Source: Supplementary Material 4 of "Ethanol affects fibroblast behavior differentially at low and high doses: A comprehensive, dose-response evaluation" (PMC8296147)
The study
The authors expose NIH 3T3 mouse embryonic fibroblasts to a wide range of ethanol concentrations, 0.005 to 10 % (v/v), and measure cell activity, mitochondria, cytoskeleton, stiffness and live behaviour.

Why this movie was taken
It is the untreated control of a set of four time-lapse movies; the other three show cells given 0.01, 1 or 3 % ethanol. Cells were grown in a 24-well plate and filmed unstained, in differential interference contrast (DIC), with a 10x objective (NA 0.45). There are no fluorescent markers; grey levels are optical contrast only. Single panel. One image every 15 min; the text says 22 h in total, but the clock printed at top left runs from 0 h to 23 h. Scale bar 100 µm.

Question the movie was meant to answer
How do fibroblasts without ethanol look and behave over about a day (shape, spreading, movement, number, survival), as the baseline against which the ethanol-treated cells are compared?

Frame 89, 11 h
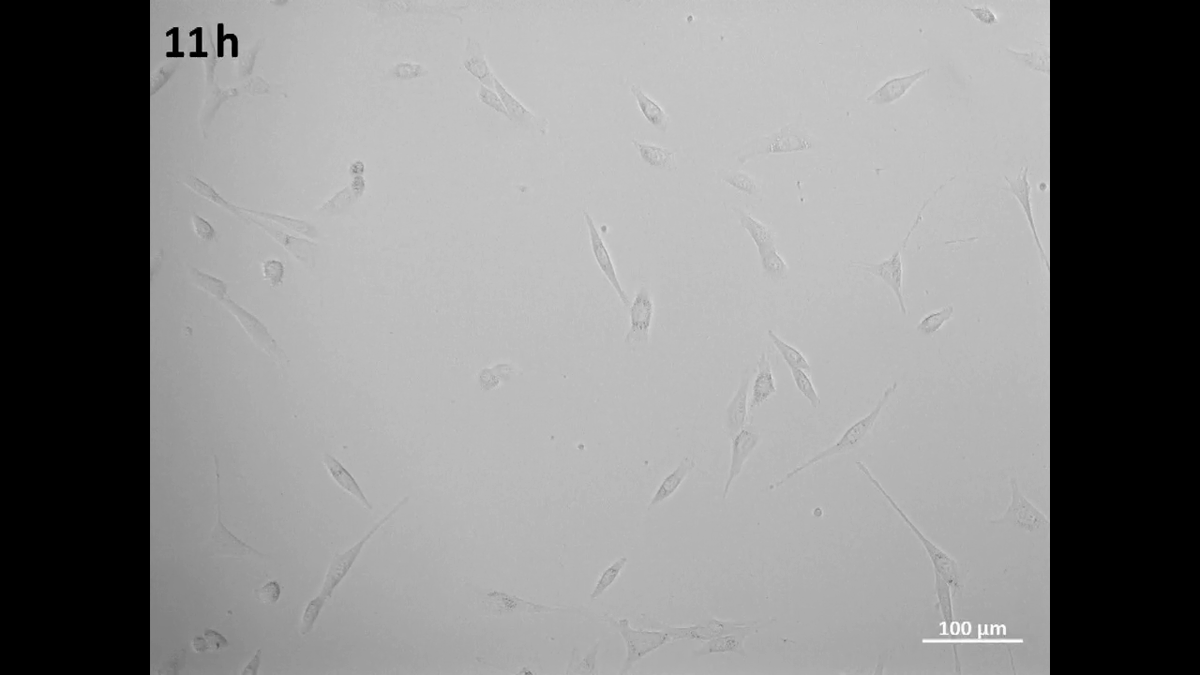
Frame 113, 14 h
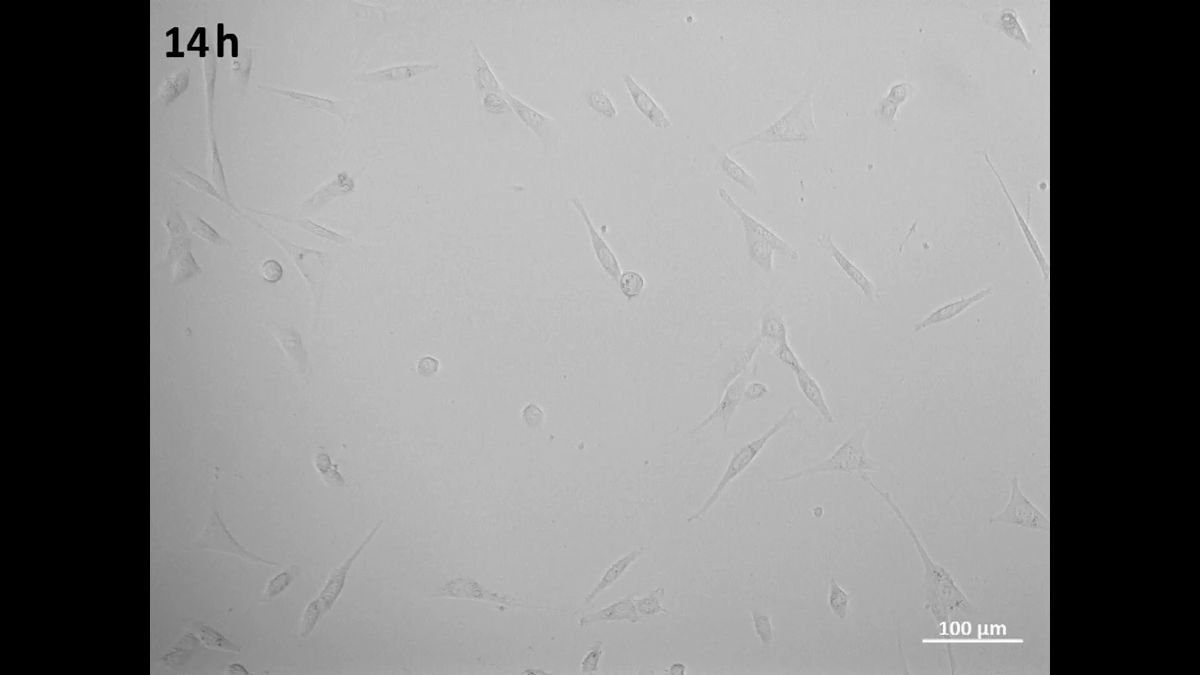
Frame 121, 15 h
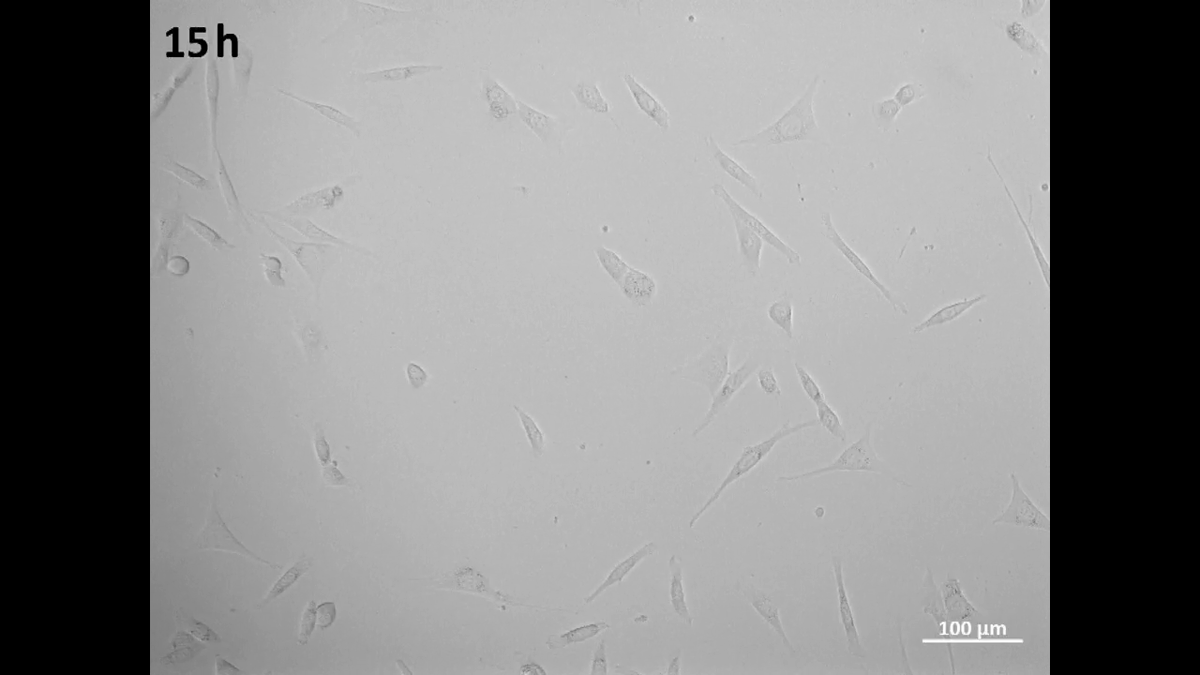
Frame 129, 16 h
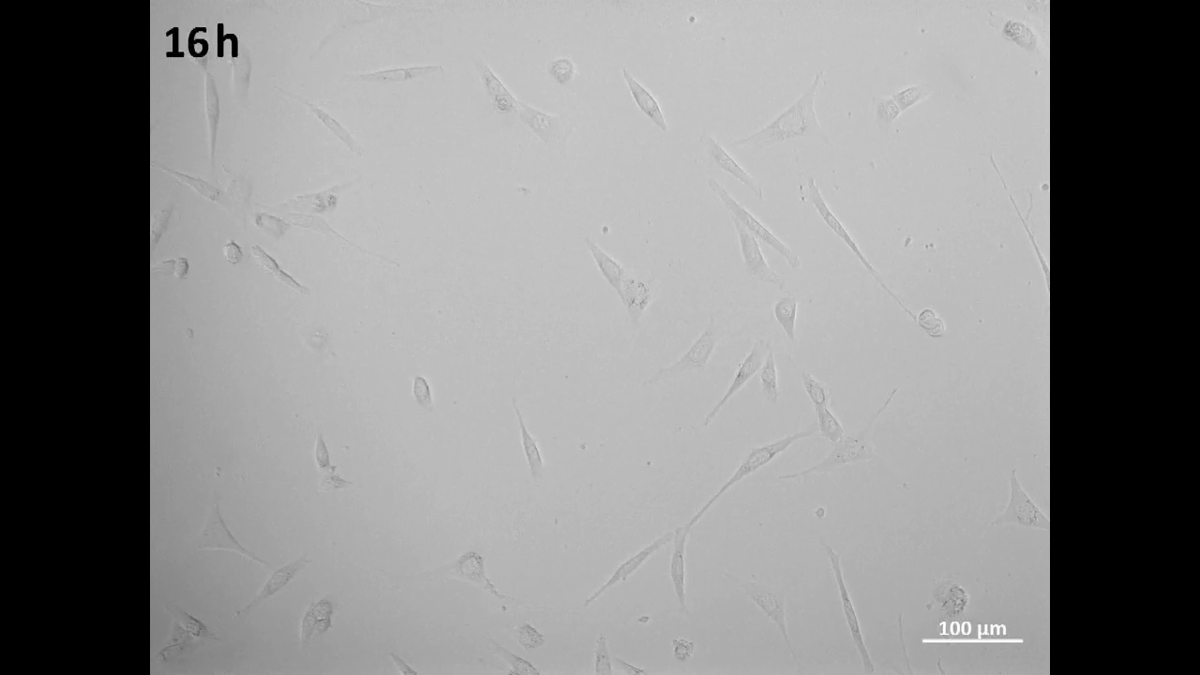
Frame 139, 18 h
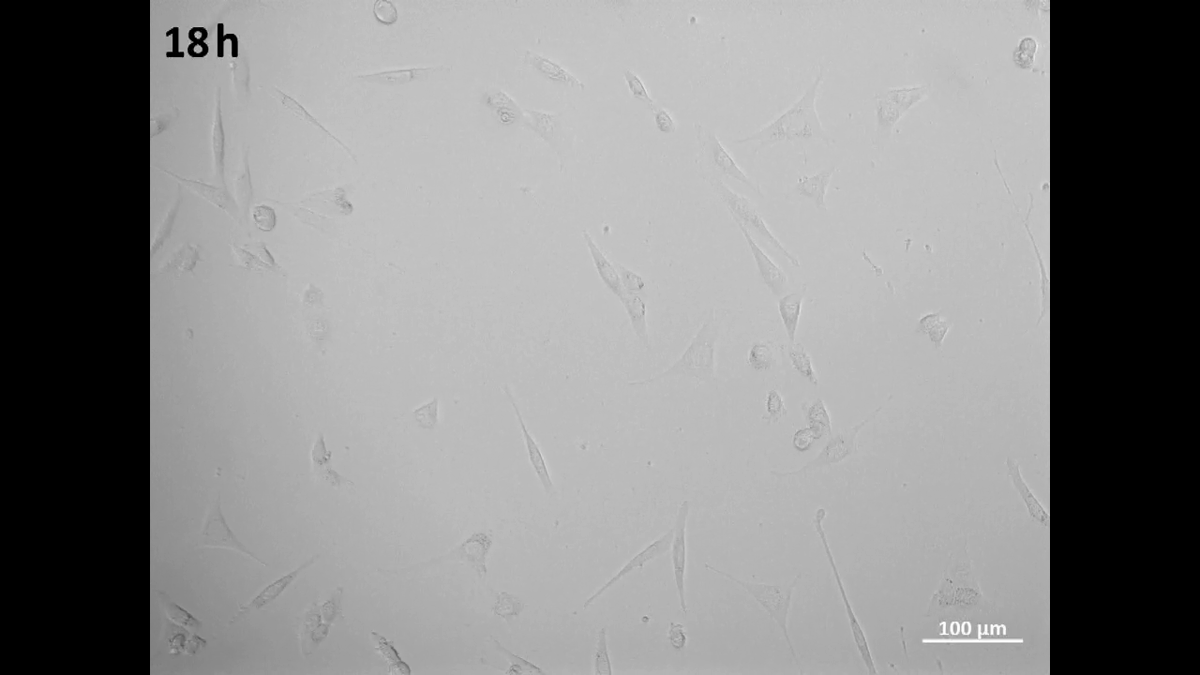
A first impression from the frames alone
A neighbour crawls to a failing daughter pair, attaches to it, and holds it for the rest of the movie. Seen: the lower daughter sends a thin tail toward a newly divided, flat neighbour (72-77). By 82-89 that neighbour lies along the line of the tail and touches the pair. The tail then disappears, and two shrunken dark bodies sit at one end of the flat cell for about 11 h, staying there while the cell changes shape (92-179). Established: non-professional phagocytes, including fibroblasts, can bind and engulf apoptotic neighbours. Inference: the tail may have guided the neighbour by contact, or pulled it, and the persistent binding may be stalled or very slow engulfment. A chance collision with sticky remains is a serious alternative. The notes mention possible engulfment but not the tail as a possible route to contact.

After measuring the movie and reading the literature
Fibroblast carries two collapsed sister cells
In one event in an untreated culture, a crawling fibroblast that was already approaching two sister cells that had failed to spread after division touched the thin tail of one, moved up it, and then carried their collapsed remains on one end for about 11 hours, without our being able to tell whether it swallowed them.

No test here can show death, uptake or guidance: the movie is unstained, at low magnification, and this is one event. In a sparse culture without macrophages, the neighbours of a dying cell are the only ones that could clear it. The first reader suggested that a control fibroblast was led to two failing sisters by a tail and then held them.

The sequence is there. A cell divides at frames 50-52 and its daughters stay compact and pressed together for about 3.75 h; one other control pair re-spread and separated within 2.6 h. The lower daughter grows a thin process of about 22 µm, near where the mother's had been. A flat neighbour, itself newly born, comes in from the left.

Was it guided? Before contact it had already moved 34-36 µm to the right and slightly down, and its gap to the tail tip more than halved. That meets the first reader's refuter for the approach. When it met the tail it turned about 60 degrees and moved up it. But 17 of 49 tracked windows over the four movies, 8 of 19 in this one, contain turns as large. The tracker is rough, yet the turn alone is not evidence of guidance. Pulling is untested.

Both sisters then collapse. By eye the upper, not yet reached, is granular first, but the measured brightness of both changes together at frame 82, when contact begins. Their failure to spread came hours earlier, so an inherited or mitotic fault is likelier than killing by the neighbour, which is not excluded.

The remains then stay on one end of the flat cell for about 11 h, moving left 23 and then right 56 µm, while debris stays within about 3 µm. They are attached. Whether they are inside cannot be told: one still protrudes at frame 179, and their fading is matched by free debris.

The most useful comparison is 1 event in the 1 % ethanol movie. A dark body appears beside a cell, is on it by the next distinct image, and stays visibly attached for about 6 h; a similar body is seen on and off for the rest, through division, about 14 h in all if it is the same one. So lasting attachment can occur without a tail. The full sequence appeared in 0 of 3 other movies, in selected regions.

The source text searched, Figs 4 and 5 and the supplements do not report this. Fibroblasts attaching to and slowly engulfing dead cells of their own kind is published. What remains is one live instance of a known behaviour, with an unproven tail route. A next step is to score many contacts with and without tails, using membrane-labelled z-stacks.

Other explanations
1. Tail contact redirects the neighbour: for, a turn of about 60 degrees as it meets the tail. Against, it was approaching already, and 17 of 49 windows show turns as large; n = 1. 0.2. Active pulling by the tail: no test possible, tail shortening equally fits the neighbour covering it. 0.05.
2. Complete engulfment with slow digestion: for, one body overlies the cell late and dark area shrinks. Against, the other body protrudes at 179 and free debris fades too; depth is unresolved. 0.2.
3. Attraction from a distance: the net pre-contact heading was 13-14 degrees downward while the lower body lay 25-50 degrees upward, although the tail tip lay only 0-24 degrees off horizontal. 0.07.
4. Neighbour causes the collapse: for, both daughters change brightness at 82, the time of contact, and the lower collapses within about 1 h. Against, by eye the daughter it had not reached becomes granular first, and neither had spread for 3.75 h. Not excluded. 0.15.
5. Drift, focus or repeated frames: excluded for the co-movement by low drift and static debris; repeats only halve the time sampling.
Rivals can overlap, so these do not sum to 1.

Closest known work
Nearest: PMC7864402 (opened, passages). Same: living fibroblasts attach to dead cells of their own kind, then engulf them, slowly (Tenon fibroblasts 0.09 % at 1 h, 0.48 % at 2 h); mitotic cells can engulf too. Differs: heat-killed cells added, fixed times; in the passages read, no natural death of sisters, no tail, no long carriage. Left as new: only this live instance, and the unproven tail route.
PMC6695441 (opened, passages): 21 normal tissue lines, fibroblasts included, fully engulf dead cells of their own kind. Differs: labelled heat-killed cells, uptake shown.
PMC4669715 (opened, passages): tethering receptors bind apoptotic cells; an artificial one raises efferocytosis in mouse embryonic fibroblasts. Differs: engineered receptor, no movement tracked.
PMC5712531 (opened, passages): review; fibroblasts long known to engulf apoptotic cells; death by engulfment discussed.
PMC9456247 and PMC3728300 (abstracts only): find-me and eat-me signals; CD14 tethering by non-myeloid cells.
Eight searches found no paper on a dying daughter's tail guiding a neighbour; this is a limited search.

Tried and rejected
Automatic neighbour tracking locked onto its sibling; the refined hand track starts from the hand positions. The 1 % body tracker followed the wrong target, so that case rests on viewing. A first turn baseline (17 overlapping windows) was replaced by 49 non-overlapping windows; that tracker still mixes in segmentation errors, its links are looser, and it cannot see the thin neighbour itself, so it is only a rough guide. Tail-tip values at 82-84 jump as tail and neighbour merge and were not used. Fading as a sign of digestion rejected. One of three debris specks was not a real speck. The 0.01 % pair, first used as a case of a tail that failed to recruit, was withdrawn: its neighbour passes without clear contact, the tail seen late points away from it, and that pair has not collapsed. The draft duration of 7.5 h for the compact pair was an error (3.75 h).

